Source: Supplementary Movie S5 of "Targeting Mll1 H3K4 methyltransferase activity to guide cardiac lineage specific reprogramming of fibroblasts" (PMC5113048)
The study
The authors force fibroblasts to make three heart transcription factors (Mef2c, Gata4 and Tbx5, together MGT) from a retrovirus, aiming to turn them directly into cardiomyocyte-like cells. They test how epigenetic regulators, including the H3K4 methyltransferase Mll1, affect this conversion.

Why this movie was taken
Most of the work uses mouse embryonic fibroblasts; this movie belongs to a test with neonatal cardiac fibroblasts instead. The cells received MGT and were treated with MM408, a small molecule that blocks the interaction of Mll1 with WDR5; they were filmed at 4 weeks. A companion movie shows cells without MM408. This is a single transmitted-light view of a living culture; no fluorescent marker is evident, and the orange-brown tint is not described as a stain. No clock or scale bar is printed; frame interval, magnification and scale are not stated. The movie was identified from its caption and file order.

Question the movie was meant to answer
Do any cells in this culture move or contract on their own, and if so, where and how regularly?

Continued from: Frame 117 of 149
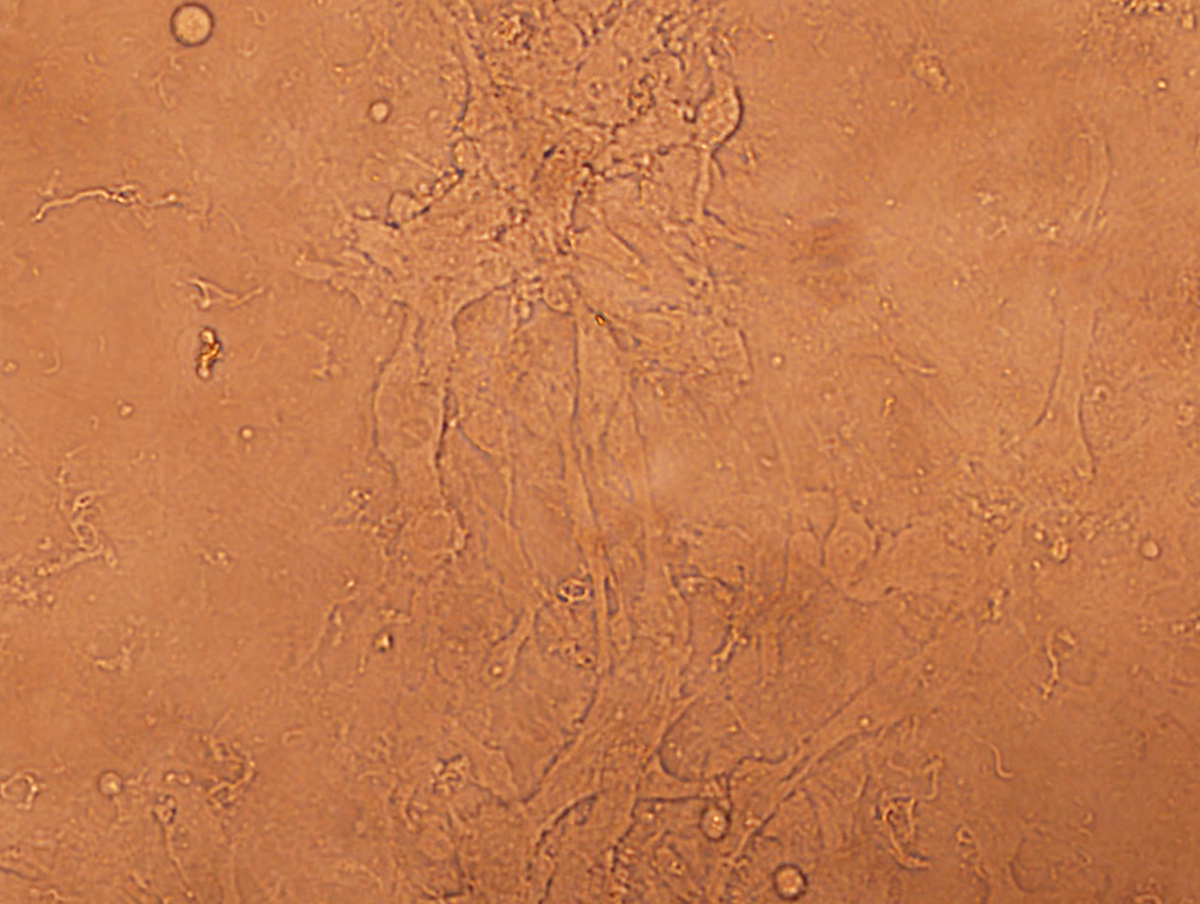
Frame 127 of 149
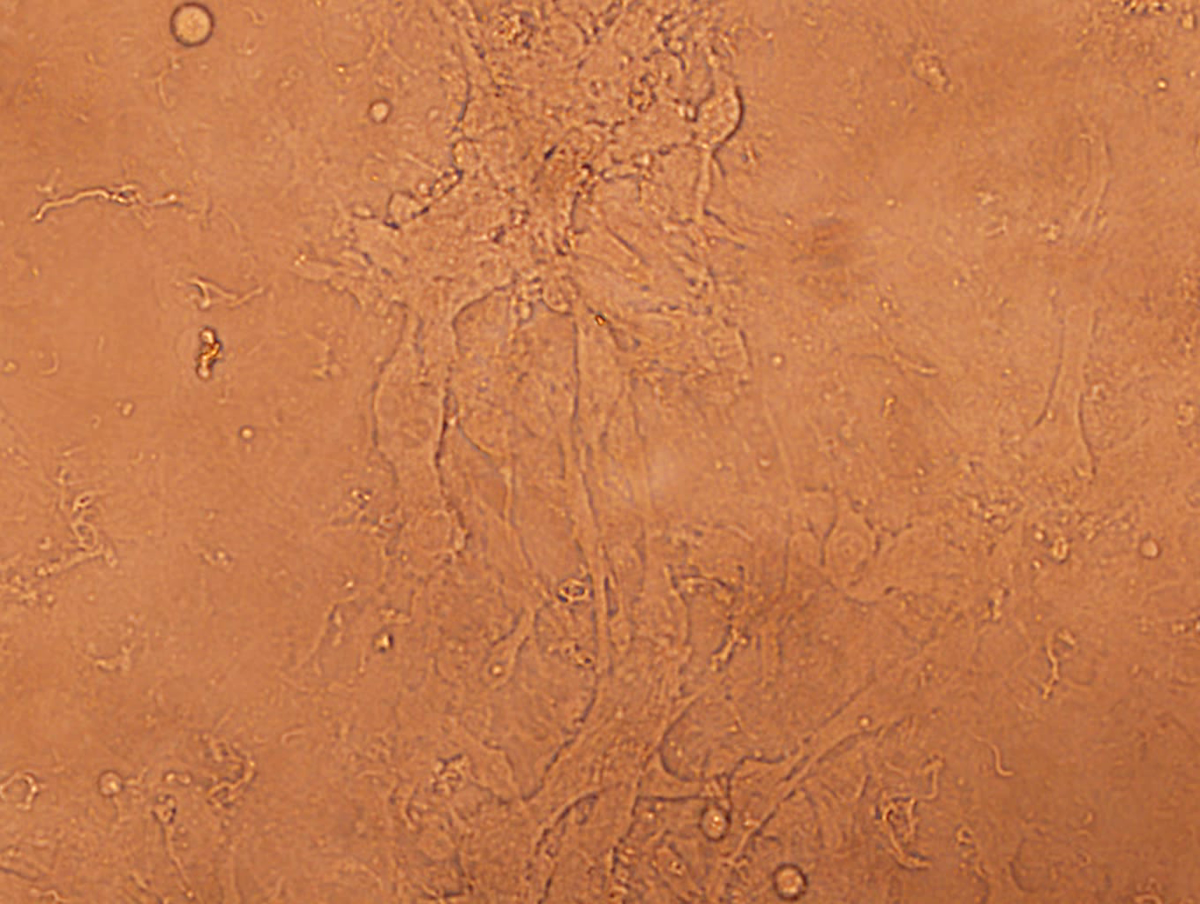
Beating is as strong as at the start. The base cell shortens near frames 120, 123 and 126, exactly three frames apart, the cluster near 121 and 125, and the second junction near 123, 125 and 127. Undiminished movement after so many cycles means the active cells are restoring their calcium and energy between beats and are not fatiguing or slowly contracting to a fixed length.

The arched edge where thin cells hang from the cluster feels these contractions. It and the small rounded cells at its top shift slightly when the base cell or the cluster shortens, then return. Further out, the long cells nearest the bare side stay almost still, so the pull dies away within a few cell widths and those cells show no beat of their own.

The floating body leaves the spindle and crosses the thin cells at the same pace, without changing the beating beneath it.

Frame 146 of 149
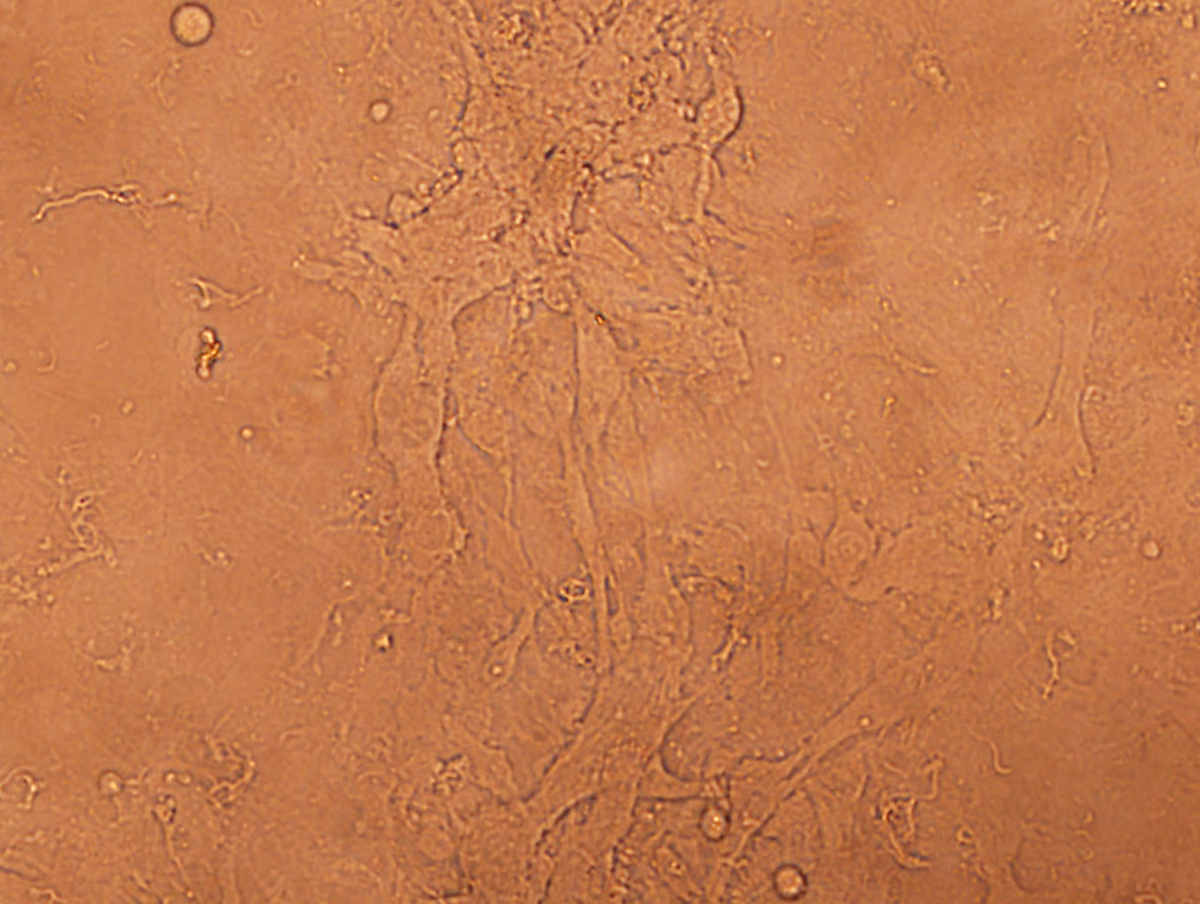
All active sites keep beating. From frame 127 to 146 the base cell and the second junction each contract about five times and the cluster and the area flanking the junction about seven, with the slow shift beyond the junction near frames 132 and 143. Near 130 and 145 the base cell, cluster and junction contract in the same frame, yet between those moments they separate again. A common pacemaker should hold them together at every beat, so these meetings are probably chance among rhythms of similar speed.

The long cells at the bare edge do not beat. The floating body passes over the outermost one around frames 137 to 140 and moves on to the bare side, and the cell beneath keeps its border and attachments. The field therefore holds contracting and silent cells side by side, which suggests that the conversion is patchy. Nothing here shows how much of that is due to MM408.

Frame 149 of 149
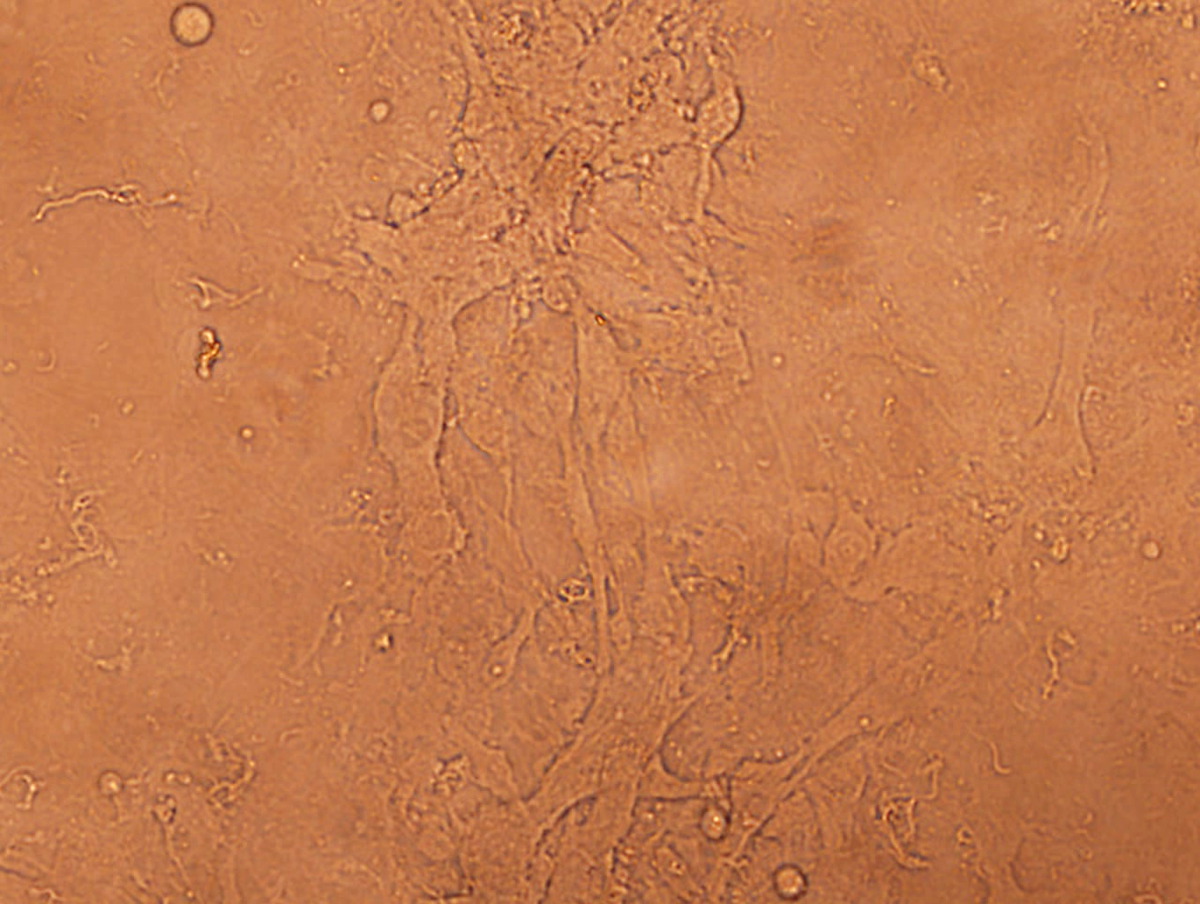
The culture ends the movie still beating. The cluster and the second junction each contract near frame 148, while the base cell rests and is starting to move again at frame 149. The long cell at the bare edge stays still, and the floating body moves on over the bare side.

The movie's question gets a positive answer: cells here contract on their own, at several separate places, in small twitches that last one or two frames and recur every two to five frames at the steadiest site. The sites do not share one rhythm, so the tissue is a set of small beating units and not a coupled sheet. Organised sarcomeres and calcium release are the likely basis, though neither is seen. Because a beat lasts hardly longer than a frame, some will have been missed and true rates may be higher. Residual cardiomyocytes in a neonatal cardiac preparation could also beat, so lineage tracing would be needed to prove these were fibroblasts.

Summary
Neonatal cardiac fibroblasts were made to express Mef2c, Gata4 and Tbx5, which co-operate to switch on genes for sarcomeres, ion channels and calcium handling. A fully converted cell fires, releases stored calcium, shortens and relaxes. MM408 blocks Mll1–WDR5 binding and probably weakens programmes that compete with the cardiac one, though this movie alone cannot test that.

A crowded cluster gives way to a strand of long, branching cells that runs to a second junction. From the first frames to the last, small twitches recur in the cluster, in a cell at its base, in the second junction and in a small area flanking that junction. Each lasts one or two frames and returns to the same resting shape. The long cell beyond the junction adds a slower movement about every 8 to 20 frames. The central spindle is tugged at each end on different schedules, while the flat cell beside the strand and the long cells at the bare edge do not beat. From about frame 60 a floating, out-of-focus body crosses the field in a straight line at steady speed and does not affect the cells.

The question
Yes. Cells contract on their own at at least four sites, plus the slow one. The base cell is the steadiest: about 42 beats in 149 frames, two to five frames apart and most often three (for example frames 120, 123 and 126). The cluster and second junction also give about 40 beats each, with more variable intervals. At a beat, points on opposite sides of the site move towards each other by up to nearly a tenth of a nucleus's width, while the refractile clump on the bare side stays fixed, so this is local shortening and not drift of the field. The cluster, base cell and junction show no shared timing beyond chance. Beats hardly longer than a frame can be missed, so true rates may be higher, and without a frame interval no rate per second can be given. Contraction implies working sarcomeres and calcium release, but neither is imaged.

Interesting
The cluster and the base cell touch yet beat independently. I am fairly sure of the timing but not the cause: gap junctions may be missing, or silent cells may separate them. In other work, two cardiomyocyte clusters brought into contact took up a common rhythm (PMC8178324). Connexin 43 staining, dye transfer and calcium imaging would test this.

The companion culture without MM408 also beats. There one patch moves as a unit, about 30 times in 149 frames, with pauses of up to about 12 frames. Treated cells beating at several sites without long rests at the base cell would fit more conversion or steadier pacing, but two fields prove nothing. Counting beating sites and intervals over many blinded fields would.

Silent cells lie beside beating ones. They may be unconverted fibroblasts, or cells stalled between making cardiac proteins and building contractile structures, a barrier described elsewhere (PMC6800441). Staining for troponin and α-actinin after filming would tell. Lineage tracing would exclude residual cardiomyocytes from the neonatal heart as the beaters, which I cannot rule out.

